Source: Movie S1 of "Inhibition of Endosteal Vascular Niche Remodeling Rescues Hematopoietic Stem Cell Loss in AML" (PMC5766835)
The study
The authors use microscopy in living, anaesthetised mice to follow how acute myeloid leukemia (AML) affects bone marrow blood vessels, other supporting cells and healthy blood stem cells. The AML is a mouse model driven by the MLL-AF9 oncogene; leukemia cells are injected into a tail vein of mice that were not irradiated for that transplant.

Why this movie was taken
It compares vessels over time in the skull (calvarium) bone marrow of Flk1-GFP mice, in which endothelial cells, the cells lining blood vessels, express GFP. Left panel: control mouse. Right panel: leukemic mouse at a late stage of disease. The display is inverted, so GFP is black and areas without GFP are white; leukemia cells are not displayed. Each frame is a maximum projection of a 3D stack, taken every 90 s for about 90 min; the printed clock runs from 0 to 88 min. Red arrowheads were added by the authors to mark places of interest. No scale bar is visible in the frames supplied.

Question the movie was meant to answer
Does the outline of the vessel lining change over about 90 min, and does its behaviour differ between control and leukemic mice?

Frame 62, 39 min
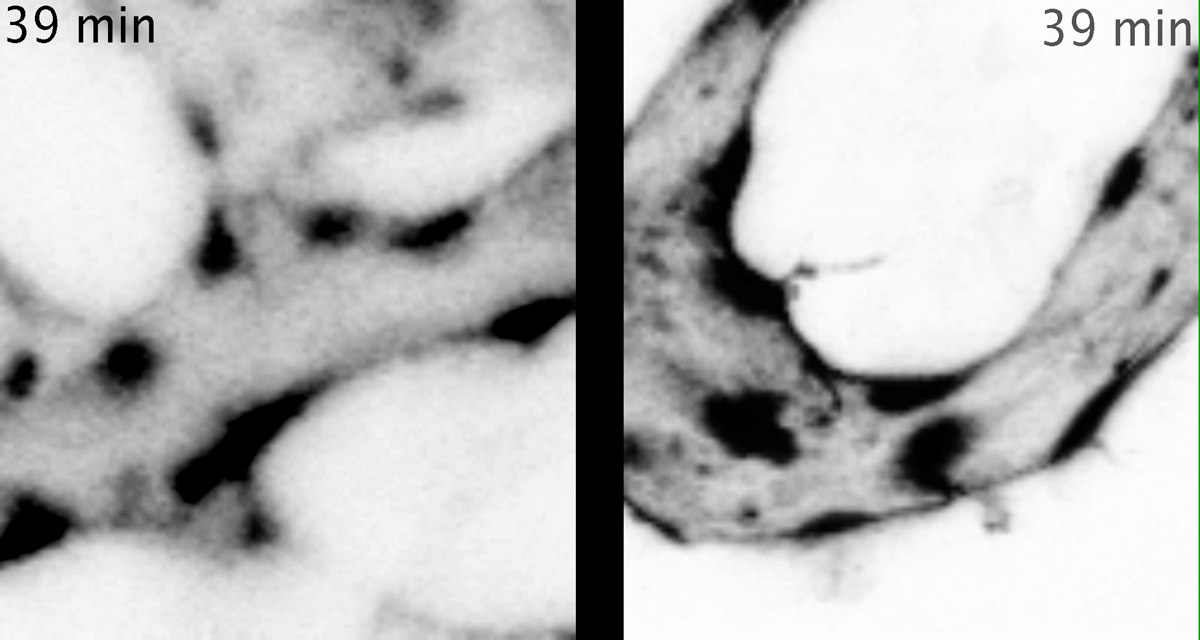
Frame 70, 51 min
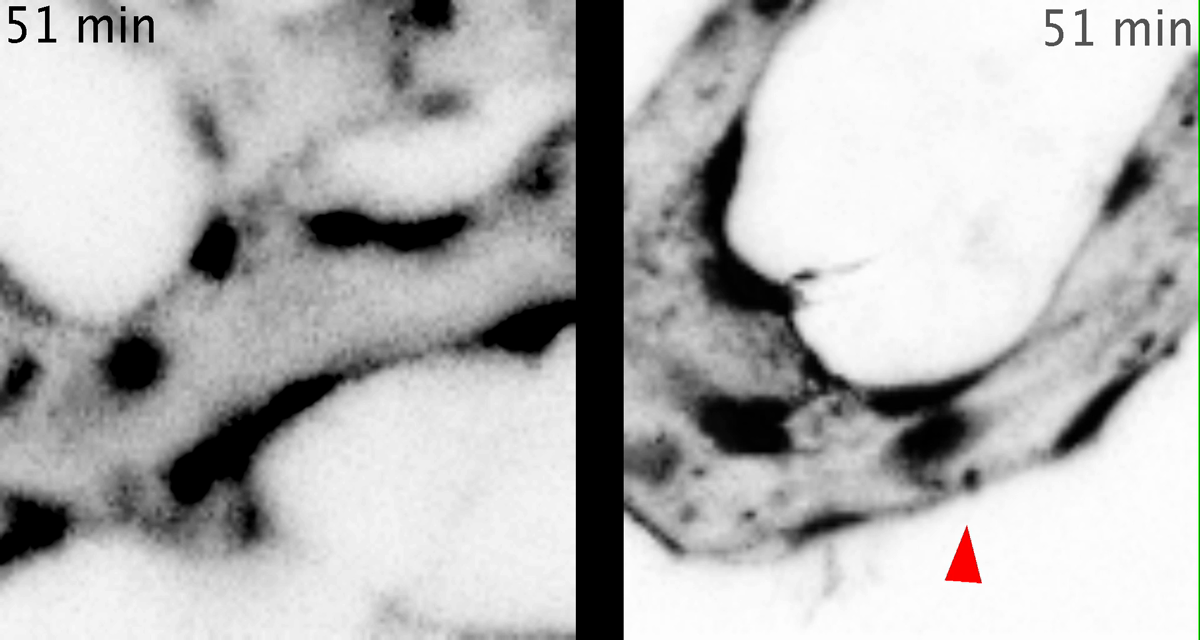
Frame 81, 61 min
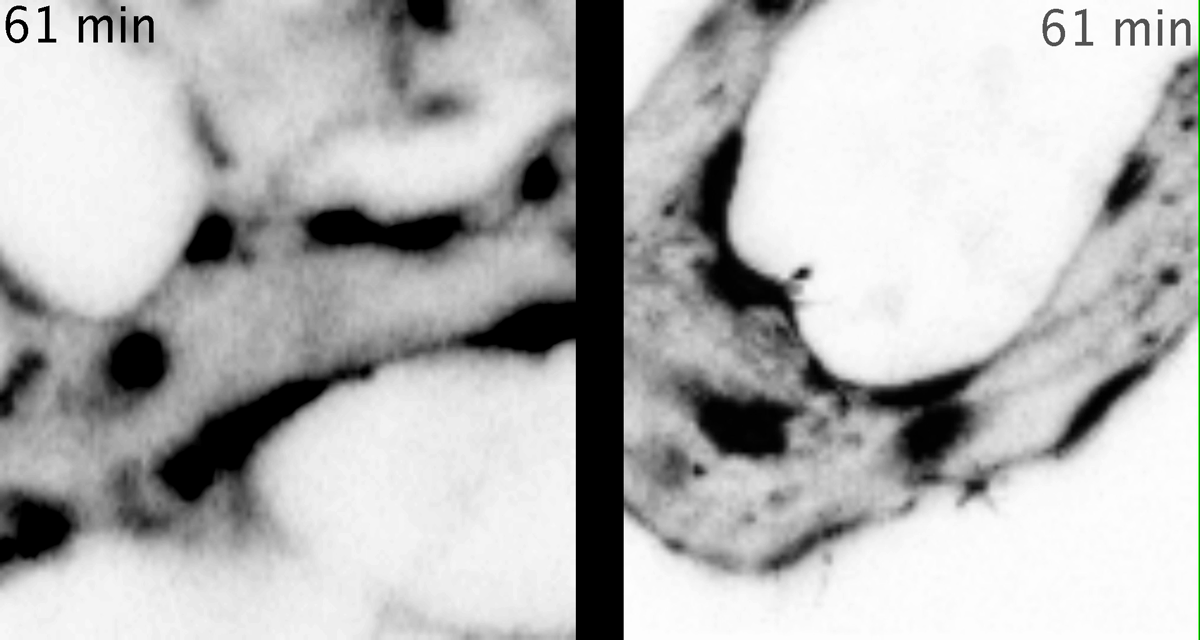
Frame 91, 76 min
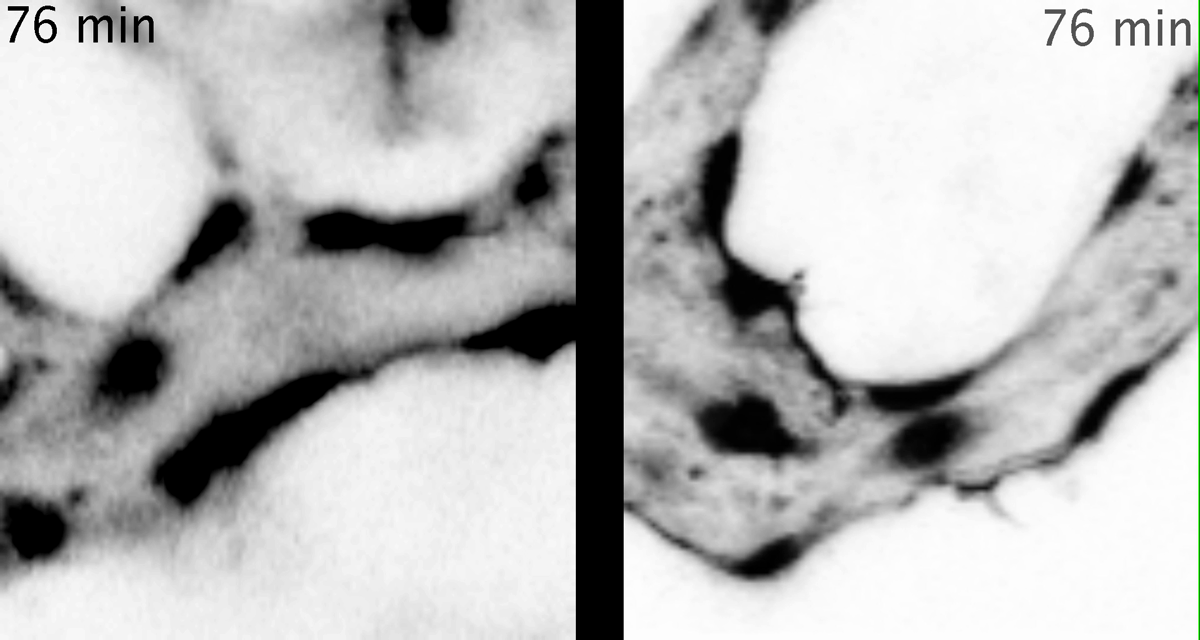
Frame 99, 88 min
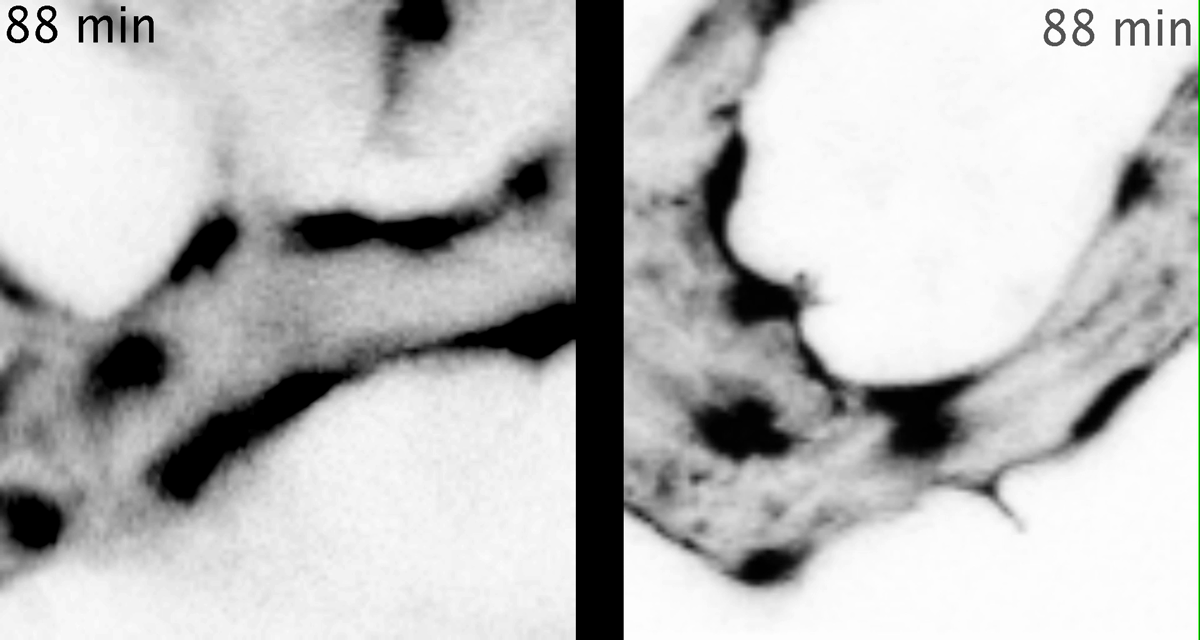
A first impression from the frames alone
The flat outer wall turns into a lasting V-shaped bulge, and an endothelial cell body slides into its point. Seen: the outer wall between the corner and the thick cell body is nearly straight until about 46 min. It then thins, bows outward and becomes a pointed bulge. The cell body moves along the wall by about its own length and sits at the point from about 70-76 min to the end. The bulge does not relax, although every nearby fine process cycles. Inference: this could be an early step of vessel-wall remodelling. The thin lining may yield to lumen pressure, the cell may migrate and push, or space may open where undisplayed tissue cells moved away. The wall starts to bow before the cell body reaches the point, which weakens the idea that the cell body alone pushed it out.

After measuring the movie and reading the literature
Leukemic marrow vessel wall bulges, then cell follows
In one leukemic mouse, one stretch of marrow vessel wall that had been nearly flat for about 45 minutes shifted outward over a few minutes and stayed out to the end of the movie, and a bright wall-cell mass then shifted into the tip, but a depth change hidden by the flattened image cannot be ruled out.

What could not be tested comes first: only a maximum projection of one channel is supplied. Whether the wall moved within one plane, and why, is untested, and the event was counted once, in one vessel of one leukemic mouse.

The reported change is in the pixels. The lower wall between the corner and a thick endothelial body is steady for about 45 min (SD 2.1 px), passes 3 SD at 51 min, is out by 26 px at 57 min, then creeps to about 42 px and does not relax. It is local: from 39-45 to 84-88 min, 3 of 29 wall segments move outward by more than 20 px and all three are this site, while 6 of 29 move inward by 12-20 px. Neighbouring in-lumen structures move at most 0.4 px in the bulge direction. The cell body stays put until about 60 min, then its brightest point moves 60-70 px into the apex, continuously in a straightened view. So the body cannot have started the bulge by arriving at its tip, though it could have pulled.

I tested the depth rival against a known case. In the control panel, where structures visibly fade out of depth, the edge spreads over 46-100 px between thresholds. At the leukemic bulge it spreads over 9-21 px, is sharp again by 54 min, and travels through intermediate rows. That favours real motion. But at 45-51 min two edges coexist, which partly favours a second sheet coming into view. Bright GFP at this wall also falls to 0.34 by 60 min and returns to 0.88; one of six other structures dips and returns more weakly. I therefore put real reshaping at about 55% and depth or tilt at 35%. An earlier statement that vessel area falls is withdrawn, as it depends on threshold.

Among mechanisms, weak anchorage fits the paper's stroma loss and vessel oscillation, and passive displacement is proposed for healthy marrow vessels over hours. Pressure, vacated space and cell pulling stay open.

Fig. 2G shows the bulge but its arrow marks a neighbouring process; Fig. S1 is static; the passages and legends read describe only retracting sprouts. No paper opened describes this wall-first, cell-second sequence. It is a modest lead that the authors' 3D stacks could settle.

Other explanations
1. Depth change or tilt in a maximum projection: about 35%. For: double edge at 45-51 min (visible); brightness dip and return; inward motion of 6 of 29 segments; the control panel shows that depth drift does alter outlines. Against: outer edge itself advances and continues for over 30 min; edge is sharp from 54 min, unlike the control fade; local to 3 of 29 segments. A wall bowing at only some depths would give the same double edge.
2. For the cell part, one body fading and a second appearing: about 25%, overlapping rival 1. For: brightness minimum near 57-60 min. Against: continuous movement in the strip. No nuclear label to settle identity.
3. The cell body initiating the bulge by arriving at its tip: under 10%. Against: wall at +26 px before the body moves. Pulling from a distance is not excluded.
4. Lumen pressure on a thinned lining: undetermined within the best reading, about 20%. For: brightness loss begins before the bulge. Against: neighbouring wall goes inward; no lumen or flow data; brightness is not thickness.
5. Registration, splicing, display: under 3%.

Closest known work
Nearest: PMC5735140 (opened, passages): healthy mouse marrow vessels change position and shape over hours to months, attributed probably to passive displacement by surrounding cells. What is left as new is only the minutes-scale local sequence at one leukemic wall: edge first, endothelial cell body second, persistent to the end.
PMC5766835 (source, opened): same movie; transient sprouts and oscillating AML vessels; bulge visible in Fig. 2G but not described.
PMC7603353 (opened, passages): zebrafish endothelium with altered cortex forms lumen-filled basal blebs, some persistent, flow-dependent; different species, perturbation and scale.
PMC11496675 (opened, passages): Flk1-GFP calvarium with and without AML, blebbing and vesicle release; no lasting bulge in passages read.
PMC6045577 (opened, passages): endothelial migration in perfused corneal vessels and vessel expansion; different tissue.
PMC11841990, PMC4401640, PMC9944300: search abstracts only.

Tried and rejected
Withdrawn: the claim that vessel area falls by 16%. The change is 0% at threshold 30, 7% at 45, 16% at 60 and 24% at 80, so it mostly reflects display intensity. Withdrawn: that no other structure dips and recovers (inner wall loop does). Narrowed: the edge is not crisp throughout; it is double at 45-51 min. First cell tracker merged two bodies and lost the target. Whole-outline comparison, the control wall-edge track and the first survey (contaminated by pale patches inside the vessel) are not used as evidence; the survey was redone with patches filled. At 0-45 min, before the bulge, outward shifts up to 27.5 px at threshold 40 occur at thin-process sites and x registration shifts by up to 14 px.

